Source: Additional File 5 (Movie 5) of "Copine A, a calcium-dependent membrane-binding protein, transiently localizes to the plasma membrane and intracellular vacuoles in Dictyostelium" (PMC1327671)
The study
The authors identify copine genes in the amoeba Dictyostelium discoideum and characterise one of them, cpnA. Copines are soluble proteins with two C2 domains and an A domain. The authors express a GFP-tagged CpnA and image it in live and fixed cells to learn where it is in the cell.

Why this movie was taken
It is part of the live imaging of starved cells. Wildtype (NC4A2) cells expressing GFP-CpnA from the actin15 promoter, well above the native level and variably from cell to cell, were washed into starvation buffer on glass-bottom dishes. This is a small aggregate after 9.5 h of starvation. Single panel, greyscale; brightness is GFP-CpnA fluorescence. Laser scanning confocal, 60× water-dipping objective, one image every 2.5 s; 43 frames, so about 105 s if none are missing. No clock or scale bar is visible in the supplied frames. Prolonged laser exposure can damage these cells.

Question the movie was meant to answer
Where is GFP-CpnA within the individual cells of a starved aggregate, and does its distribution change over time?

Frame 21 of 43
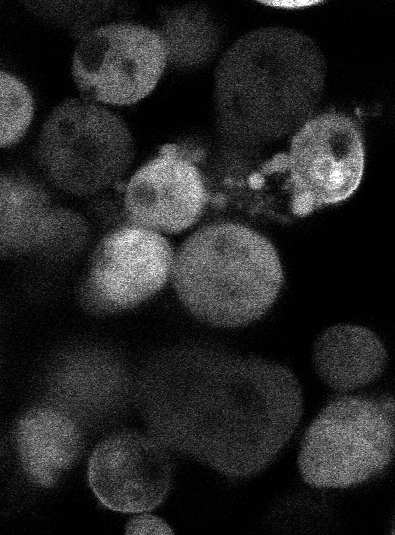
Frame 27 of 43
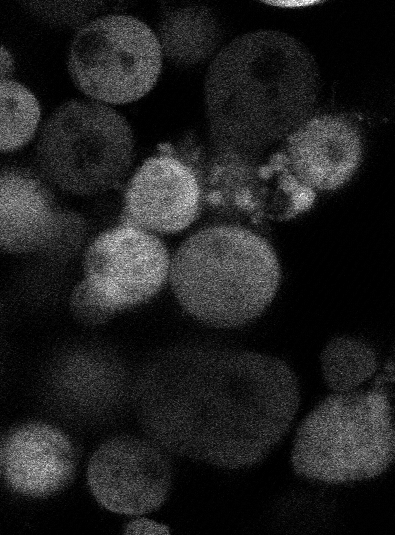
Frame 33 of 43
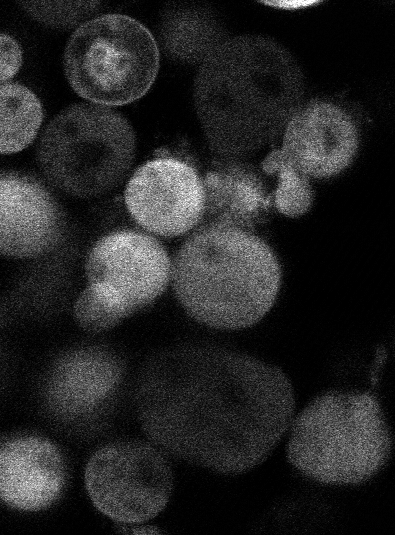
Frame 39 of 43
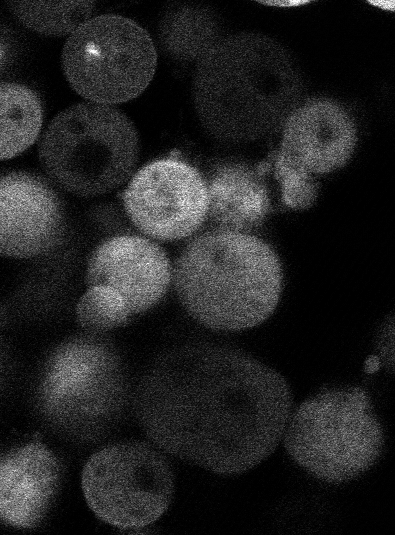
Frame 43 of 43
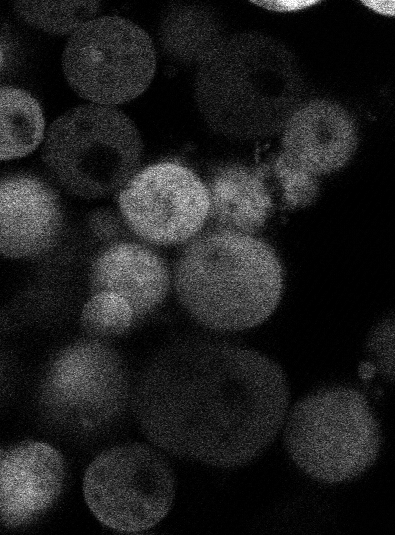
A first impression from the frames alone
An internal CpnA meshwork condenses into one bright spot that outlasts the plasma-membrane rim. Seen: a broad central meshwork shrinks to a compact spot by frames 37-38, brightens as the rim fades, persists through frames 40-41 and is faint by frame 43. Simple uniform unbinding would not give a transient bright focus. Inference: labelled vesicles or vacuoles may cluster, fuse or tubulate, or CpnA may be held there by A-domain partners or a local calcium source.

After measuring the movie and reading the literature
Copine dot outlasts membrane rim: already in Figure 4C
In one of six measured amoebae a membrane-binding protein leaves the cell surface but lingers about ten seconds longer in one bright inner dot, an event the original paper already shows and describes for this same cell.

The event is real but was seen clearly in only 1 of 6 responding cells, and it is already in the source paper. Whether the dot moved through focus, and which organelle it is, cannot be tested in these files: there is one plane, no marker and no calcium probe.

What is seen: in the upper-left cell, cytosolic GFP-CpnA jumps onto the plasma membrane and a central vacuolar meshwork between frames 31 and 32, and the bright interior then shrinks to one dot. Bright area falls from 1853 px at frame 33 to 406 px at frame 39. The dot rises from 102 to 176 grey levels between frames 34 and 38 while whole-cell signal falls. The rim has lost half its excess by frame 37 and all by frame 40; the dot keeps 77% of its peak excess at frame 40 and 19% at frame 43, outlasting the rim by 10-12 s.

What counts against 'condenses': the interior loses 62% of its excess label over frames 34-38 and the dot gains only about a sixth of what is lost, while the cytosol refills. Most of the meshwork simply lets go.

The other cells do not make this a rule. With one fixed-focus measurement, two cells in the main movie and movie 4 are ambiguous and one is weak. In movies 1 and 2 the interior unloads before the rim. Movie 3, by eye, shows rims and no focus.

I infer, at about 50% and for this event only, that CpnA leaves most membranes first and one probably vacuolar site last, with some local gain. Fixed cells show CpnA on contractile vacuoles and endolysosomes. The main rival is a change of plane or shape: the cell section grows 26% from frame 31 to 36, and both its dark spots fade. Steady neighbours and an edge that does not blur argue against a shift of the whole field, not against movement inside the cell. Vacuole collapse is possible but weakened, because the second dark spot fades too. Golgi, A-domain partners and local calcium are untested.

The paper states that a 'centrally located fluorescent dot' was often seen for a few seconds after GFP-CpnA had returned to the cytoplasm. Figure 4C, by eye, shows this cell, with an arrowhead on the dot; its panels match frames 31-40. Later copine papers describe calcium-dependent translocation and vacuole functions but no such dot in the passages I read. What is left as new is a small set of numbers from one cell, so I score it low.

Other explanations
1. Movement of a labelled structure through focus, or rounding/rotation of this cell: about 25%. For: single plane; section area grows 26% from f31 to f36; both dark spots fade together; field brightness wanders over f27-34. Against: smooth rise and fall, no progressive edge blur, xy drift <=0.4 px, bystander steady. Needs a z-stack; cannot be run.
2. Collapse of a vacuole or membrane cluster into the dot: about 18%. For: the dark compartment at the dot's edge is gone by f37-38. Against: the second dark spot fades too, interior excess falls 62%, and no emptying event is seen. Needs a membrane marker; cannot be run.
3. Local calcium source or A-domain partner, Golgi or MTOC: about 5%. Nothing here tests it.
4. Display scaling, saturation or repeated frames: <2%. Absolute values rise, few saturated pixels, no repeated frames.
Laser stress may trigger the whole episode (authors' own suggestion); it does not explain the dot's position.

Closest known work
- Nearest: PMC1327671 (source, opened). Same cell, same dot, same order of events. Left as new: only the numbers (lag, 62% loss, local gain) and the dot's position, from 1 cell.
- PMC6048903 (opened in part): six GFP-copines. Same: calcium ionophore drives copines to membranes; CpnA weakly and briefly (about 15 s) to the plasma membrane after cAMP; CpnF favours vesicles. Differs: no lingering internal dot in the passages read.
- PMC7262877 (opened in part): CpnA and contractile-vacuole/postlysosome size and exocytosis. Same organelles; knockout cells, no dot in the passages read.
- PMC9344532 (opened in part): contractile vacuole in streaming cells; bears on the vacuole rival only.
- PMC7226022 (search entry only, not opened): cPLA2 C2 domain at Golgi and curved membranes; an analogy, not a test.

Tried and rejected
- First segmentation merged touching cells; discarded for circle fits.
- Automated peak/median ratios jump between cells; superseded by the fixed-focus measurement.
- Contrast-only explanation: rejected, absolute intensity rises.
- xy drift: rejected.
- Wholesale condensation of the meshwork: rejected as the main process (62% of excess lost).
- Vacuole collapse specific to the dot's site: weakened, a second dark spot also fades.
- 'Interior always unloads last': rejected, movies 1 and 2 show the opposite.
- My earlier statement that stable cell radius argues against plane change: withdrawn; radius and area rise at the event.
- Movie 6 as a repeat: different situation.

